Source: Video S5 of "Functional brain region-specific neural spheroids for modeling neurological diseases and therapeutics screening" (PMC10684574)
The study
The authors mix human iPSC-derived neurons and astrocytes in set ratios, let them aggregate into spheroids in round-bottom wells, and use calcium recordings to compare spheroids of different cell composition, disease genotype or drug treatment.

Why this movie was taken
It records single-neuron-type spheroids, made of healthy (wild-type, APOE3) GABAergic neurons plus astrocytes (90%/10% in the study's standard mix), after about 3 weeks of culture. No drug treatment is mentioned. The cells express the calcium sensor GCaMP6f (shown in grey, brighter when calcium rises), delivered by an AAV with a CAG promoter so that both neurons and astrocytes can express it. Two spheroids are shown side by side; whether they shared one field or were combined afterwards is not stated. Live spinning-disk confocal, 20x water objective, one focal plane about 55 µm above the well bottom according to the methods. 480 frames at 1.6 frames per second (about 0.6 s apart, 5 min in total), played at 21 frames per second. No scale bar; spheroids are under 400 µm across.

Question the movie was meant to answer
What calcium activity do individual cells in these spheroids show over time, and how is it related between cells?

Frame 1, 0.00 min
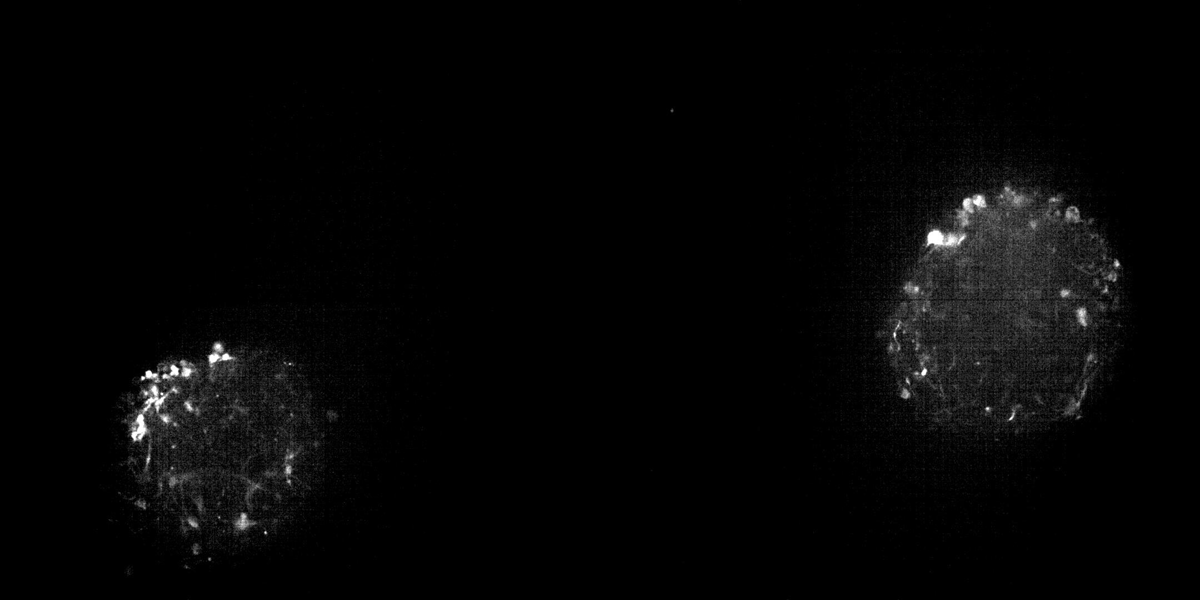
Each of these two spheroids is a small self-assembled tissue of human GABAergic neurons with a minority of astrocytes, and no glutamatergic neurons were added to drive them. When a neuron fires, voltage-gated channels admit calcium, which GCaMP6f reports as a fast rise and a decay over about a second or less. Astrocytes typically release calcium from internal stores, giving slower events lasting seconds. GABA normally opens chloride channels and quiets its targets, although in immature neurons with high internal chloride it can depolarise them. The recording therefore tests whether cells in an almost purely inhibitory network fire independently, in local groups or together.

At this moment, a scattered subset of cells stands out, mostly rounded somata and thin processes near the rim, while the interior gives only a dim haze. The rim bias probably reflects better AAV access and less light scatter there, so a dark core need not be silent. One rim soma appears as a ring around a darker centre, as expected when GCaMP stays out of the nucleus. A neighbouring group holds a very bright, filled soma, which could have high calcium, strong expression or poor health. A single frame gives no baseline, so brightness cannot yet be read as activity, and shape alone does not separate neurons from astrocytes.

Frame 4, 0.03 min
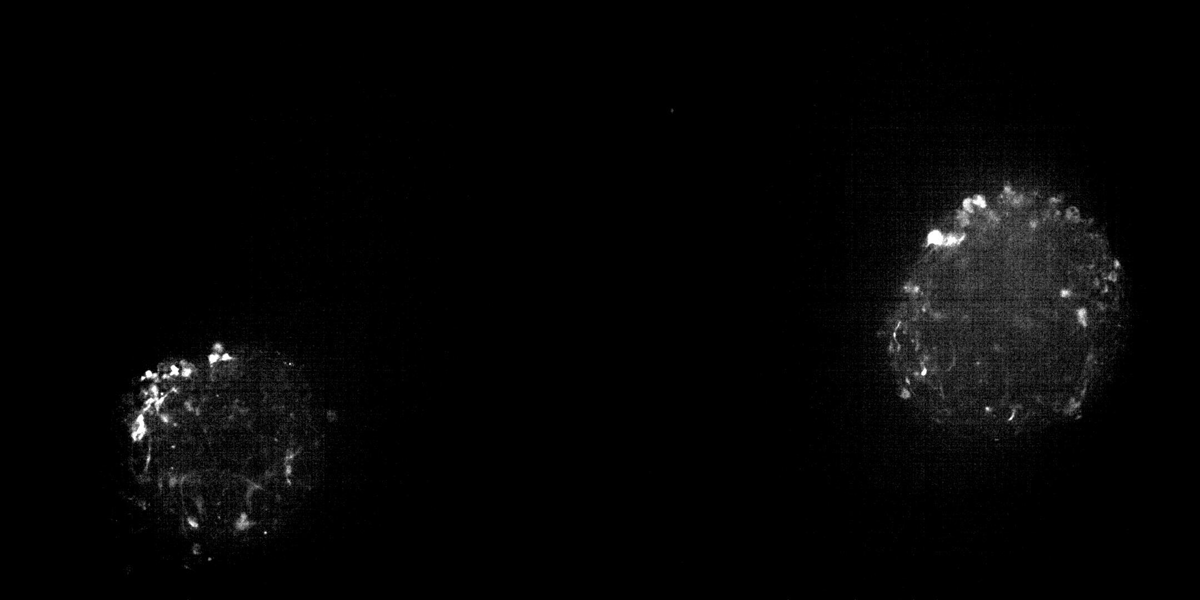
Some cells are already changing calcium together and others alone. In the larger spheroid, a spot just inside the top rim and a small soma just above the opposite-flank cell, well over a third of the spheroid's width apart, brighten together over about two seconds, a first sign of shared drive. At the same time a ring-shaped rim soma and a process along the flank lose signal, so illumination cannot explain the paired rise.

In the smaller spheroid, a soma near the lower edge dims, then brightens within one frame, the kind of step a brief burst of spikes would produce. A soma just inside the bright upper cluster and a small cell on the lower flank fade meanwhile, and a flank soma on the other side rises briefly and then falls.

These declines probably reflect pumps and exchangers clearing calcium after activity that began before or at the start of the recording, possibly a burst several of these cells shared. Slow fading fits the tail of a neuronal burst or an astrocyte event; early bleaching could add to it, but not explain the rises. The brightest groups barely change, which suggests strong expression or sustained calcium, though display saturation could hide transients there.

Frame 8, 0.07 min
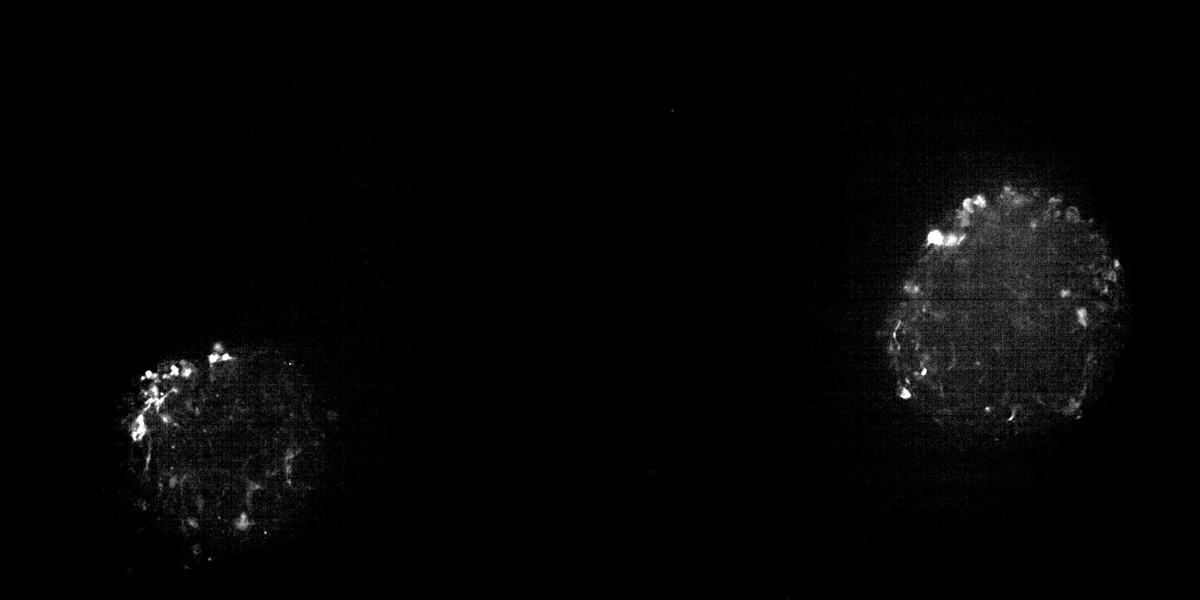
A rounded soma on the lower flank of the larger spheroid is raising its calcium alone. It stays dim for the first half of the interval, then brightens over successive frames and is still climbing, while the small bright cell and the process nearby hold steady. A single spike would bring GCaMP6f to its peak within one frame, so this stepped climb suggests calcium accumulating over a spike train, or slower store release if the cell is an astrocyte. The two cells that had risen together earlier now fall together.

In the smaller spheroid, cells on opposite sides recover in parallel: the lower-edge soma, the soma inside the upper cluster, a flank soma and a small cell outside the lower edge all lose signal over the same two to three seconds. Such fast, matching decay in separated cells is too steep for bleaching alone, since a bright soma between them changes little. It fits the tail of a burst they shared, although only one recovery is visible so far.

One cell rising alone while others recover in step suggests that independent and coordinated activity coexist. Nothing here links the two spheroids.

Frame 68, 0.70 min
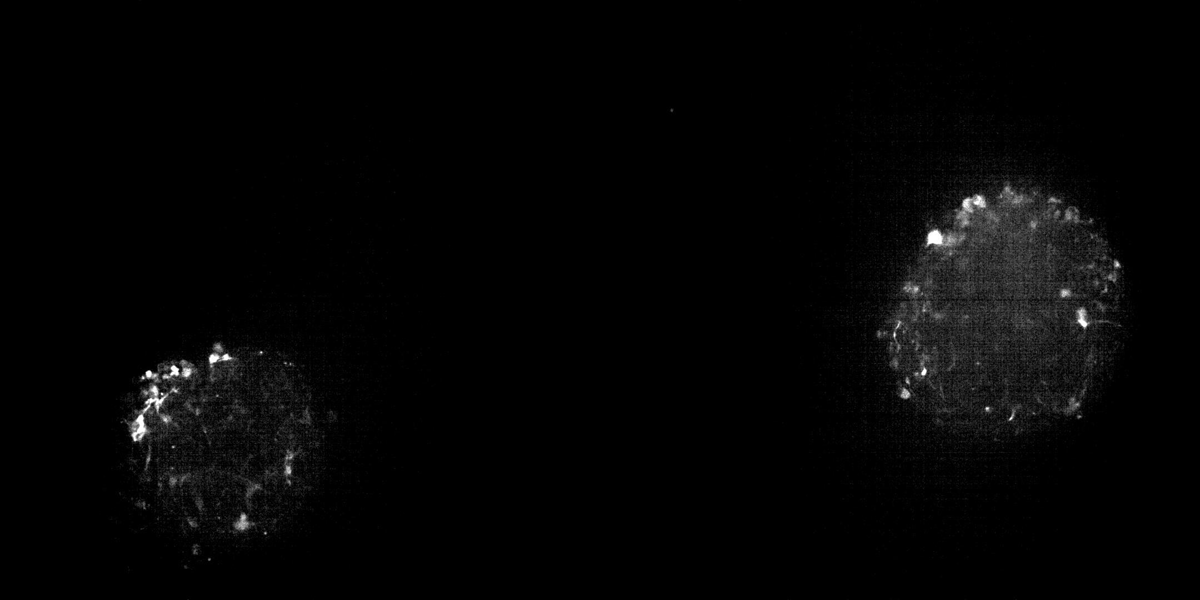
Cells spread across the smaller spheroid now burst together in a slow rhythm. The lower-edge soma with the process beside it, the soma just inside the upper cluster and a small cell outside the lower edge peak within about a second of one another near 0.16, 0.32, 0.44, 0.56 and 0.68 min, roughly every 8 seconds. A soma on the far flank joins at 0.17, 0.32, 0.58 and 0.69 but skips the 0.44 burst. These cells lie up to half the spheroid's width apart, so synaptic or gap-junction coupling is probable; GABA could excite here if chloride is still high.

In the larger spheroid, the two cells that first rose together also keep peaking as a pair every 6 to 8 seconds, with their own timing.

The larger spheroid's lower-flank soma stays outside this rhythm. It holds high calcium until about 0.33 min, some 16 seconds, then fires again from 0.60 to 0.67, as sustained firing or store release would produce. On the opposite flank, a long process lights at 0.18 min, followed within about a second by its upper end and by the soma above with its thin rimward process; that soma repeats at 0.52 and from 0.66 min. This order would fit calcium activity passing between connected compartments or cells.

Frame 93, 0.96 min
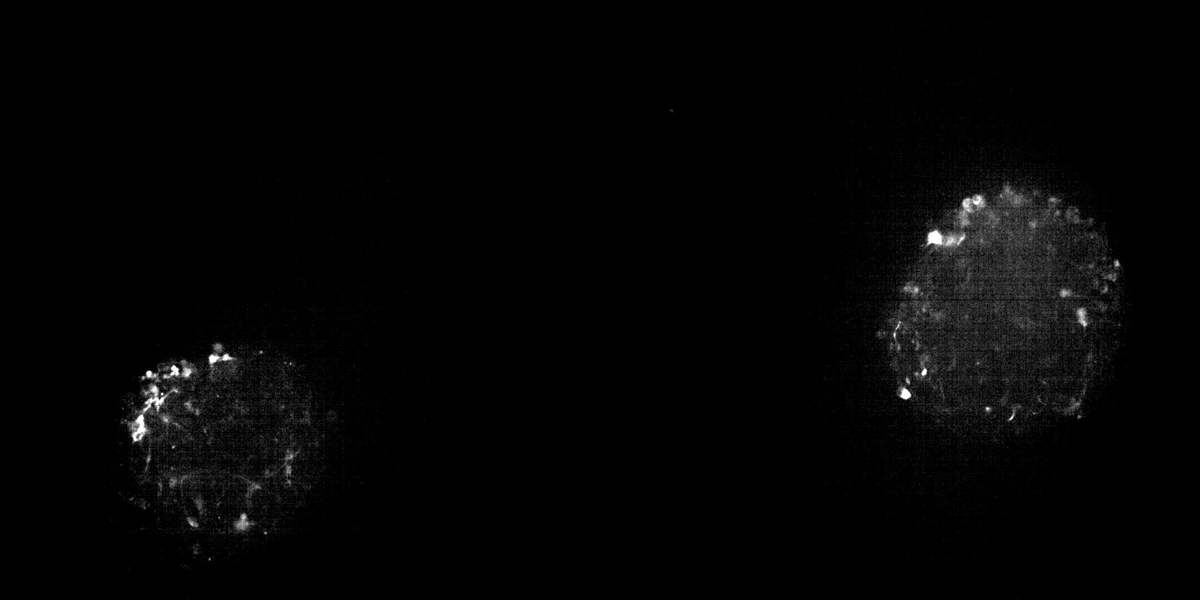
The smaller spheroid keeps bursting as a group, with its lower-edge soma and adjoining process, inner soma and small outer cell peaking together again near 0.83 and 0.96 min. The far-flank soma joins both, at 0.80 and 0.94. The repeat at the same 8-second spacing strengthens the case for a coupled network. Not every cell follows it: a point at the upper rim holds a separate flickering bout from about 0.6 min, and a thin process in the upper cluster flares on its own at 0.87.

In the larger spheroid, strong activity is still cell-specific. The lower-flank soma is low between its last event and 0.83 min, then stays bright through 0.96, a third event in the same cell that does not settle whether it is a neuron or an astrocyte. The opposite soma stays high until about 0.95 min, and it and its thin process dim together, as expected for one cell. A ring-shaped rim soma and the small cell above the lower-flank soma both rise at 0.70 and recover by about 0.83, one coincidence that does not show coupling.

The long process lights briefly at 0.87 min without the soma above it changing. The process beside the brightest soma regains calcium gradually over about 10 seconds, more like slow entry or store release than a burst.

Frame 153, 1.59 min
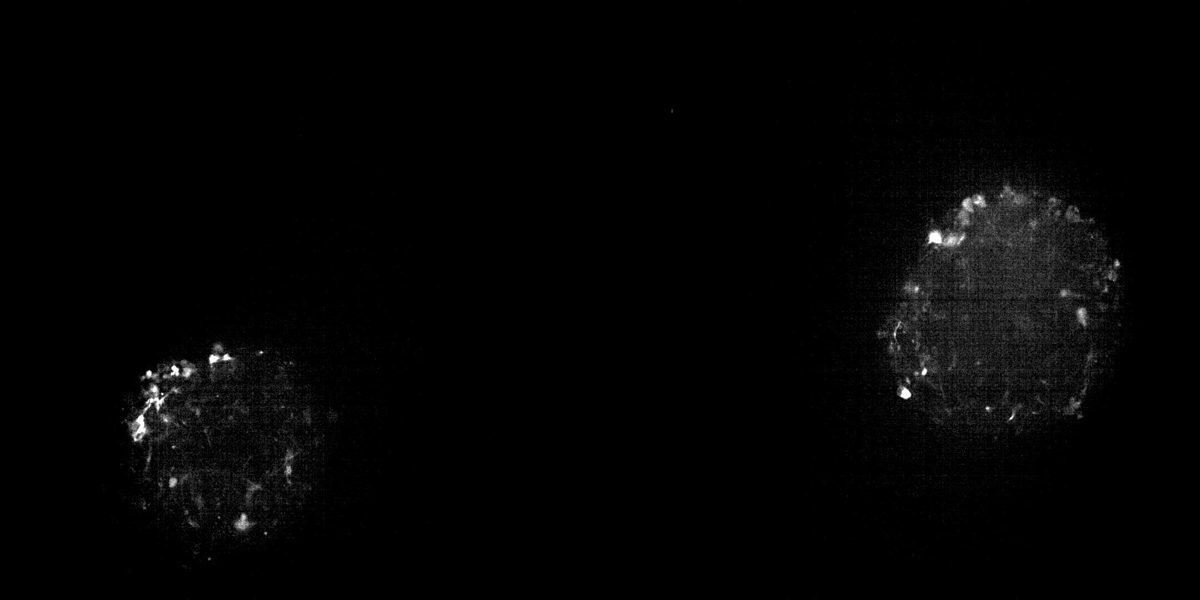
The smaller spheroid's coordinated rhythm continues while one of its somata begins a slower event. The lower-edge soma with its process, the inner soma and the small outer cell peak together near 1.10, 1.25, 1.39 and 1.53 min, and the far-flank soma fires close to each of these. A lower-flank soma that had been quiet rises within about 3 seconds at 1.38 min and then stays partly raised to 1.59, outside the rhythm. Such a plateau could be prolonged firing or astrocyte store release.

The larger spheroid's lower-flank soma cycles independently. It is dim from about 1.05 min, high from 1.22 to 1.36 and high again from 1.51, each time reaching its plateau in a few seconds and taking about 5 seconds to clear. This could be pacemaker-like bursting or repeated store release and refilling. The opposite soma stays silent throughout, so one cell's activity does not recruit the other.

The long process flashes roughly every 8 seconds (1.00, 1.12, 1.26, 1.41 and 1.54 min) with no response from that soma, which supports a separate cell or compartment with its own pacing. The small cell above the cycling soma is active once, at 1.10 to 1.19, and the ring-shaped rim soma at 1.18 and from 1.48. The timing is therefore mixed: shared in one set of cells, individual in others.

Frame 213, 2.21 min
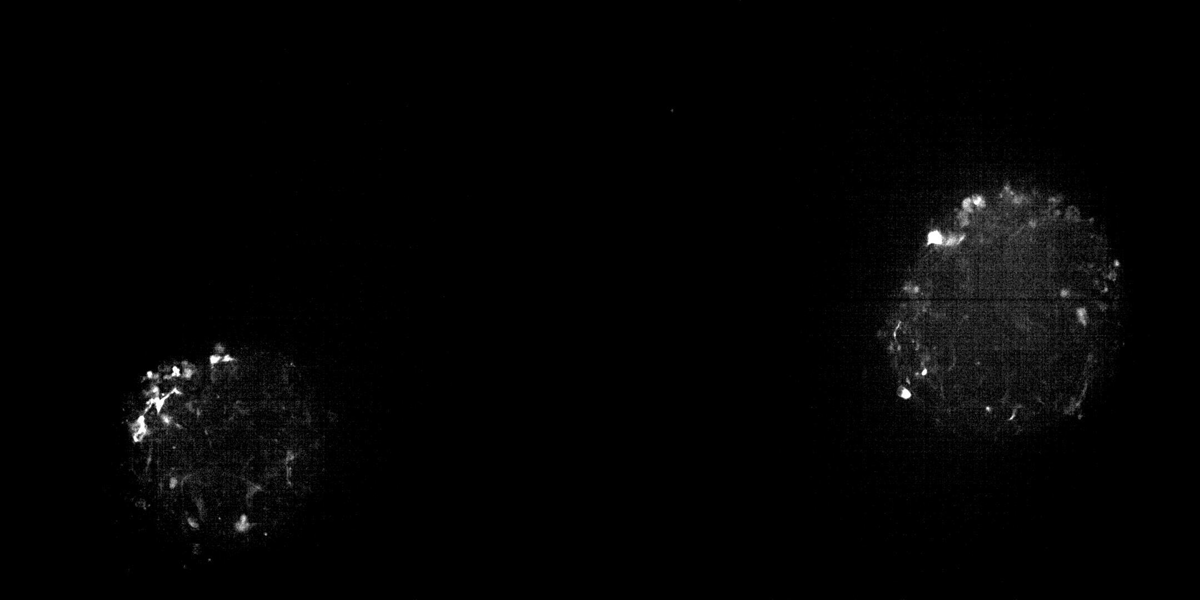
The smaller spheroid's burst rhythm persists even when one member drops out. The lower-edge region, inner soma and small outer cell peak near 1.67, 1.80, 1.97, 2.08 and 2.20 min, but the far-flank soma, which joined at 1.67, then stays quiet for about 20 seconds before firing again at 2.02 and 2.12. The rhythm therefore does not depend on that cell; it probably receives a drive that is sometimes too weak to fire it. A spot close to this soma acts during its silence, at 1.75 and 1.84 to 1.93, so neighbours need not share timing.

Within the upper cluster, the branched cell raises calcium slowly from about 1.8 min to a peak in its arm near 2.0. A neighbour peaks later, toward the end of the interval. A rise over 10 seconds or more looks unlike a spike burst and fits astrocyte store release, though slow entry in a neuron is possible.

The larger spheroid's cycling lower-flank soma is high until 1.69, then at 1.94 to 2.03 and from 2.18 min, so its intervals and durations vary. The opposite soma activates from 1.68 to 1.89 with its process lit, as the cycling soma falls; one such alternation is not evidence of inhibition. The ring-shaped rim soma flares at 1.79 and 2.07.

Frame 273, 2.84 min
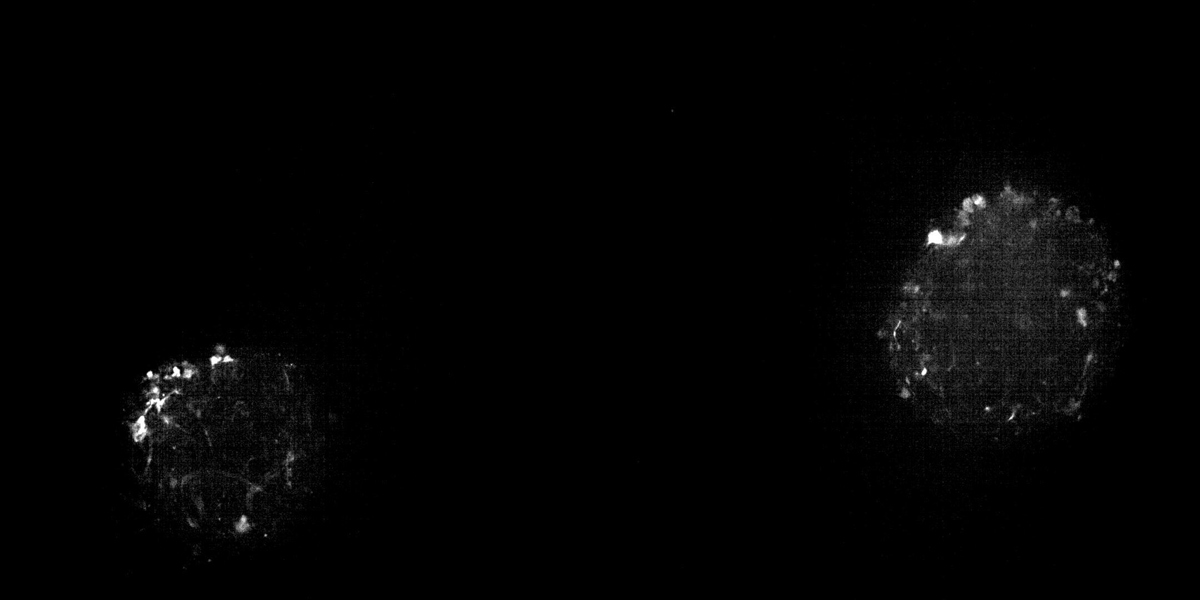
The smaller spheroid's network goes on bursting about every 8 seconds, near 2.32, 2.47, 2.58, 2.70 and 2.81 min, with the far-flank soma back in step for most of them. Between bursts the process beside the lower-edge soma dims, so its changes are repeated events rather than a lasting gain. The branched cell meanwhile loses its slow calcium rise and is near its starting level by about 2.7 min. Fast shared bursts and a slow single-cell event thus run side by side, as neurons and astrocytes might, though no marker separates them.

In the larger spheroid, the cycling lower-flank soma holds one event from 2.55 to 2.75 min. During it the opposite soma fires two short bursts, at 2.61 and 2.73 min, returning almost to baseline between them, with its thin process lit mainly at the second. Different shapes and onsets several seconds apart make a common trigger unlikely, so the overlap is probably chance.

The long process flashes at 2.32 and 2.59 min, and its upper end lights strongly at 2.71, just before or with the opposite soma's second burst, hinting that those two are connected. The ring-shaped rim soma flares at 2.36 to 2.43 and again near 2.68. No event sweeps the whole spheroid, and the larger spheroid does not follow the smaller one's bursts.

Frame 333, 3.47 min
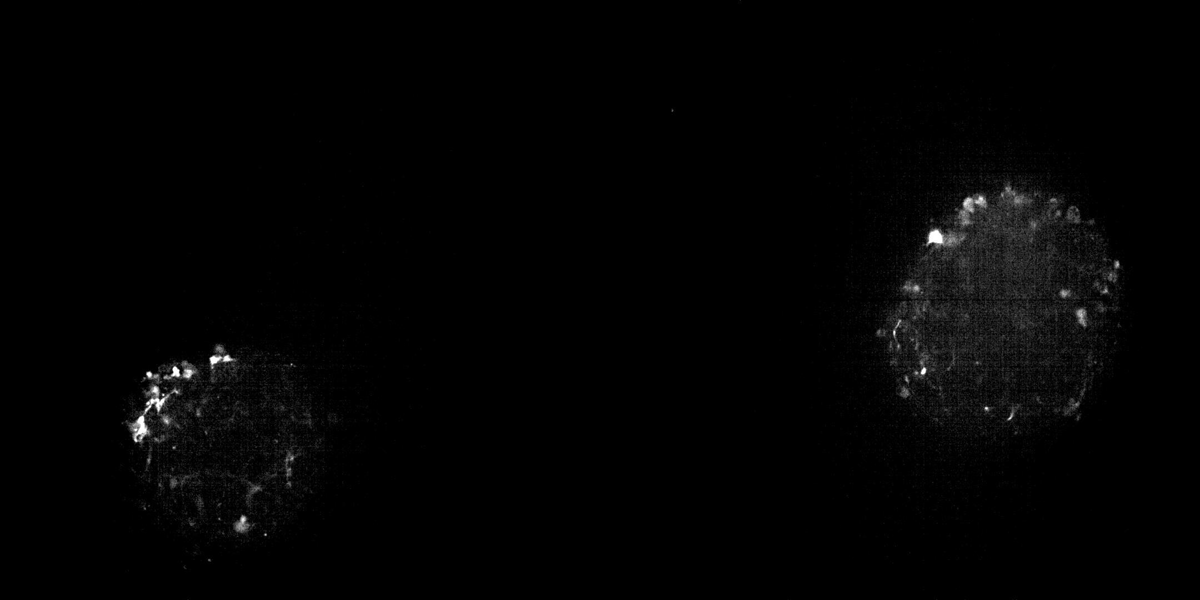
Several separated parts of the larger spheroid raise calcium almost at once, the strongest hint yet of shared drive outside its rhythmic pair. At about 2.98 min the small cell above the cycling soma, the lower-flank soma itself, the opposite soma with its thin rimward process, and the upper end of the long process all brighten within one or two frames, and the ring-shaped upper-rim soma follows about 2 seconds later. Most neighbours hold steady, so illumination does not explain it. A brief common input is possible, perhaps through depolarising GABA, but such frequently active cells will sometimes coincide by chance. Recovery is staggered: the small cell clears first, then the opposite and ring somata, while the lower-flank soma stays high until 3.17 min. The small cell and ring soma rise again near 3.35 without the others.

The upper end of the long process had been flashing every few seconds since 2.83 min. The process beside the brightest soma dims to a low by about 3.45, like the slow loss of a sustained load.

The smaller spheroid bursts together at 2.93, 3.05 and 3.18 min, then its whole rhythmic group falls silent for about 14 seconds before resuming together at 3.42. A joint pause and restart, including the far-flank soma, is hard to explain by independent cells and supports coupling.

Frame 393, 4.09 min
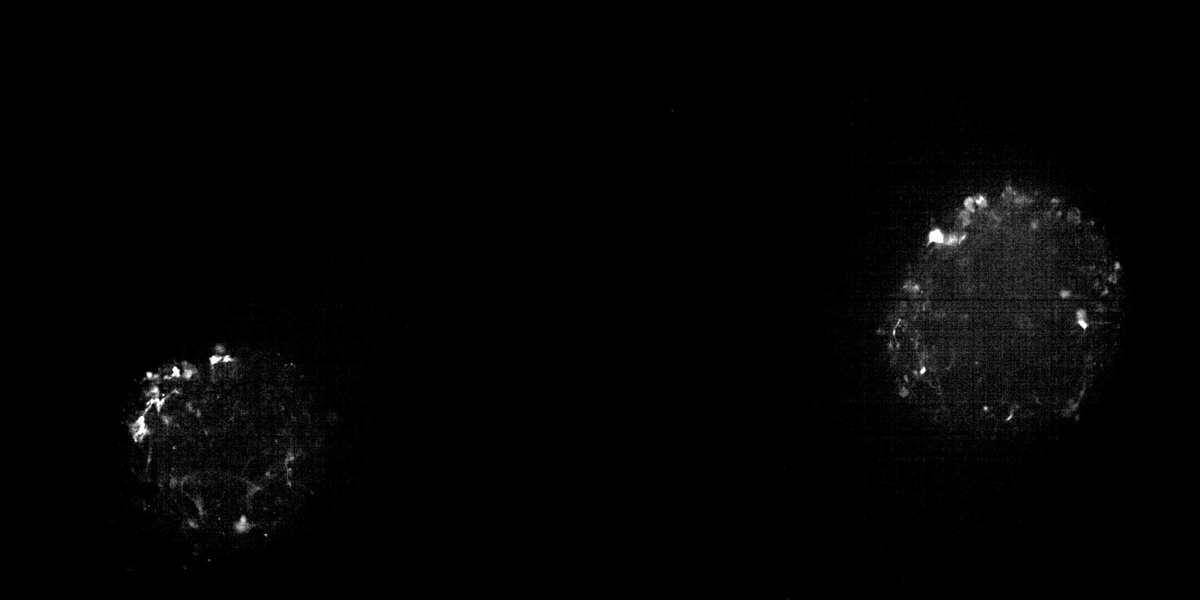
The smaller spheroid's bursts resume after their joint pause and are now more widely spaced. The inner soma, the process near the lower-edge soma, the small outer cell and the far-flank soma peak together at 3.61, 3.78 and 3.95 min, about 10 seconds apart, and begin another burst at 4.09, when the lower-half process brightens. The lower-edge soma adds smaller events between some of them. A slower rhythm shared by all of them suggests that group excitability, not one cell's clock alone, sets the interval. A spot near the far-flank soma flashes separately at 3.55 and 4.02 to 4.08, again outside the group.

In the larger spheroid, the two flank somata act apart. The lower-flank soma is high from 3.53 to 3.74 min and then low; the opposite soma shows only a faint rise near 3.60 during that event and is strongly active later, from 3.89 to 4.09, with its thin rimward process lit. The small cell above the lower-flank soma is active at both times, and the ring-shaped rim soma flares at 3.51, 3.64 and 3.83, overlapping only partly, so no fixed order links them.

The lower part of the long process flashes at 3.88 min. The process beside the brightest soma regains calcium by about 3.6 and holds it, a plateau that suggests sustained entry or slow store release.

